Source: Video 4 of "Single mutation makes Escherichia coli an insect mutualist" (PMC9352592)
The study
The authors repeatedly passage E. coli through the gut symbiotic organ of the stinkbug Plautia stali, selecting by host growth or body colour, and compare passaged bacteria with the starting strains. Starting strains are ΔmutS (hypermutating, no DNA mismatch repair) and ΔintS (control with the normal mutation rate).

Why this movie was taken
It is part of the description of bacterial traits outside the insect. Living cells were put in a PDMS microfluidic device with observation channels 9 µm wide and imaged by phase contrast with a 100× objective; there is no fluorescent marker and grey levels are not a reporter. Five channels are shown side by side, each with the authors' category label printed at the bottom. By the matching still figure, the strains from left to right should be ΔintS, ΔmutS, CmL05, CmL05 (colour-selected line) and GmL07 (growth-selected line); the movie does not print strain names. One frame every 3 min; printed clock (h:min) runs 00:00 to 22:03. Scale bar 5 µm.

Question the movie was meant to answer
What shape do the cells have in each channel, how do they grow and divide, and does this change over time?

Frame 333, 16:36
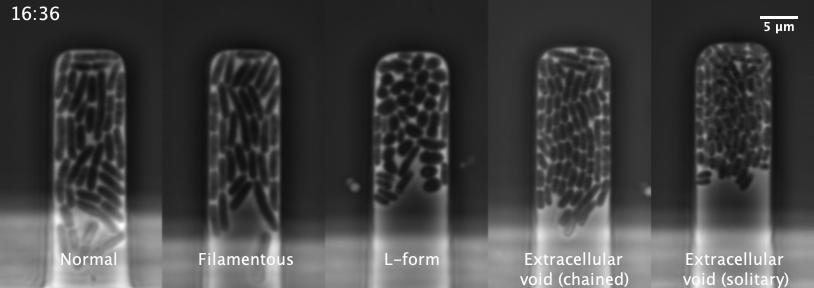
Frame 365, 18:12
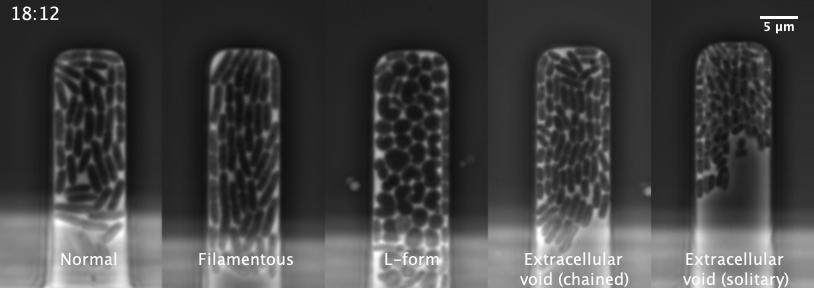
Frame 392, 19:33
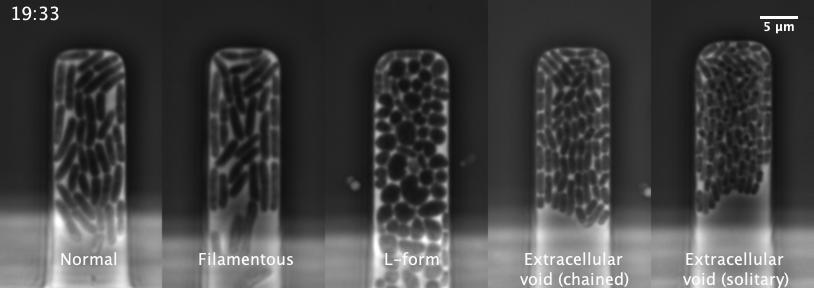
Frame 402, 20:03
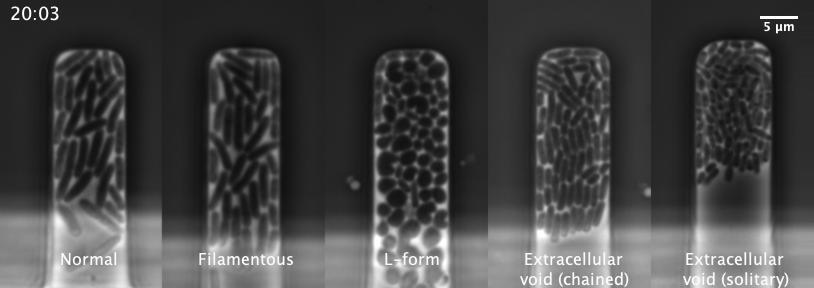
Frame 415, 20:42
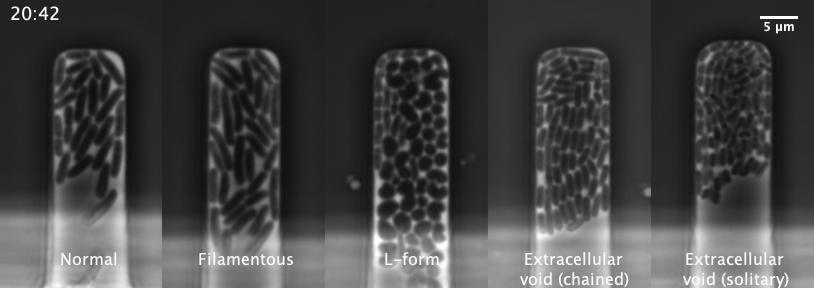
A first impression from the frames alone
After rounding, the crowd stops its growth-and-shedding cycle and stays full to the mouth although it expands more slowly. Seen: as rods, this crowd's front stays several micrometres short of the mouth in the sampled frames and repeatedly loses and regains ground. From about 17:18 to 22:03 the round-cell crowd reaches past the mouth in every sampled frame, while the rod channels keep losing and regrowing their fronts. The earlier estimate has expansion slowing from about 60 to about 75 min per doubling. Slower growth with a fuller channel means cells leave less readily, so growth rate is not the cause. Inference: round or wider cells may wedge between the channel walls and jam, may stick to one another through altered surfaces, or may lack the aligned files that slide out together. A shape change that alters how long a lineage keeps its place could matter in a narrow symbiotic organ, but that link is speculation.

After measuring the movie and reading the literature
Rounded bacteria stay past their channel's mouth
In the one channel filmed where insect-adapted E. coli turned from rods into wide round cells, the crowd largely stopped losing its outer cells inside the channel and stayed past its opening for almost five hours although it grew more slowly; why is untested.

First, the limits. This is one round-cell channel. Flow, channel height and replicates, which the cause depends on, could not be tested from the available files.

An E. coli crowd in a dead-end channel grows outward and loses its outermost cells to the passing medium. The first reader proposed that when the CmL05 rods turned round, this loss stopped although growth slowed. The full frame series bears out the change, with two corrections.

As rods, this crowd kept its front a median 4.8 um inside the mouth and lost ground 28 times in 15 h. Rounding began near the closed end at about frame 300 and reached the front at about frames 322-336. The last rod-type loss was at frame 322. The front then advanced at 8.2 um/h, near the cells' own speed of about 9 um/h, so little was being lost; as rods, cells had arrived at about 15 um/h while the front stood still. It was past the mouth in 97 of 97 frames from 346 to the end. Expansion fell from 0.84 to 0.60 per hour, so faster growth cannot explain the filling.

First correction: shedding did not stop. Round cells still leave at the bottom of the picture around frames 378, 401 and 406. The place of loss moved out by at least about 6 um, and its true rate lies outside the frame.

Second correction: fullness is not special to round cells. The rod-shaped 'chained' CmL05 channel filled past its mouth for 2.1 h, also with slowed expansion, and the two starting strains spent most of the late movie past theirs. What differs is persistence without clearing, once.

The most telling evidence is one mixed front, frames 327-338. By eye, 0 of about 4 exposed round cells were lost, against roughly 8-10 rods. This argues against a general fall in flow at that moment. Against it: at least two wall-side rods also stayed, and shape is partly confounded with side of the channel.

Rounded cells are about 1.4-1.9 um wide against 0.9 um. Comparable channels are about 1.15 um high, so grip between floor and roof is the simplest reading; it is inferred. Stickiness, or lower flow later, is not excluded.

The paper shows the shape and counts its frequency (Fig. 4f,g) but does not mention or plot filling or retention. The nearest opened paper, PMC5938360, describes wall friction in dead-end channels; others cover slow division of wide cells and shape-dependent takeover. I found no report of this switch, and rate it a new case of known confinement mechanics. A role in the insect organ is speculation.

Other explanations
1. Flow past this mouth fell (~20%). For: slow expansion and fullness go together here and in the chained channel's filled episode (0.53/h). Against: rods still left the mixed front at frames 328-336; cross-channel synchrony of losses is not clear (L-form/chained p=0.03, one of ten pairs, uncorrected), but it is unknown whether panels share a device. Flow itself is not measured; a later fall could explain the persistence after 17:15.
2. Cells stick to each other or to the PDMS (~20%). For: anti-adhesion additives are stated only for the microchamber device. Against: improved lines have reduced curli/matrix. Untested.
3. Loss of aligned files that slide out together (~5% as sole cause). For: rods leave in stacked groups (frames 321-322, 328-329). Against: short, tilted rods were also lost at the mixed front.
4. Chance long filled episode as in rod channels (~10%). For: 43- and 80-frame runs in rod channels. Against: 97 frames with no clearance to the mouth, starting as rounding arrives; but n=1.
5. Measurement artefact: excluded for the filling itself (raw kymograph and frames), not for the loss rate after 352, which the picture edge censors.

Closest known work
Nearest opened: PMC5938360 (passages read): E. coli in dead-end PDMS channels 1.15 um high; wall friction opposes outward growth and slows elongation, residual growth broadens cells. Same: friction and growth in dead-end channels. Differs, and left as new: a spontaneous rod-to-round switch within one channel, followed by the front moving out past the mouth.
PMC7576201 (passages read): widened E. coli in channels divide more slowly; width imposed by the channel.
PMC13674858 (passages read): simulation in open-ended channels; coccus-like cells displace rods by invading lanes near the centre. Shape alters who keeps place; but two open ends, and cells are removed on crossing the end rather than washed off.
PMC10718426 (passages read): one-lane expulsion model; no width effect on retention found.
PMC5493932 (passages read): aspect ratio and growth rate set alignment in slits; fast flow used against adhesion and overgrowth.
PMC7434903 and PMC7991099 (search abstracts only, not opened): L-forms in microfluidics / rod-to-L-form conversion; no retention at an open mouth in the abstracts.
Ten searches found no report of a rod-to-round switch stopping loss from an open channel.

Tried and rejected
First front detector gave spurious deep drops from gaps inside the crowd; replaced by an occupancy rule, same conclusion. Label text masked; fronts near it are approximate in the Filamentous channel (upward steps near +3.7 um coincide with the label), so its 91% is uncertain. Across channels, expansion rate against front position: no significant relation in any of five (L-form rho -0.39, p 0.08). Synchrony of losses as a flow test: not decisive. Width segmentation under-splits rods; only the large shift in the L-form channel is used. Cell-by-cell automatic tracking at the mixed front was not done; the counts there are by eye. Videos 2 and 3 opened: wrong geometry.

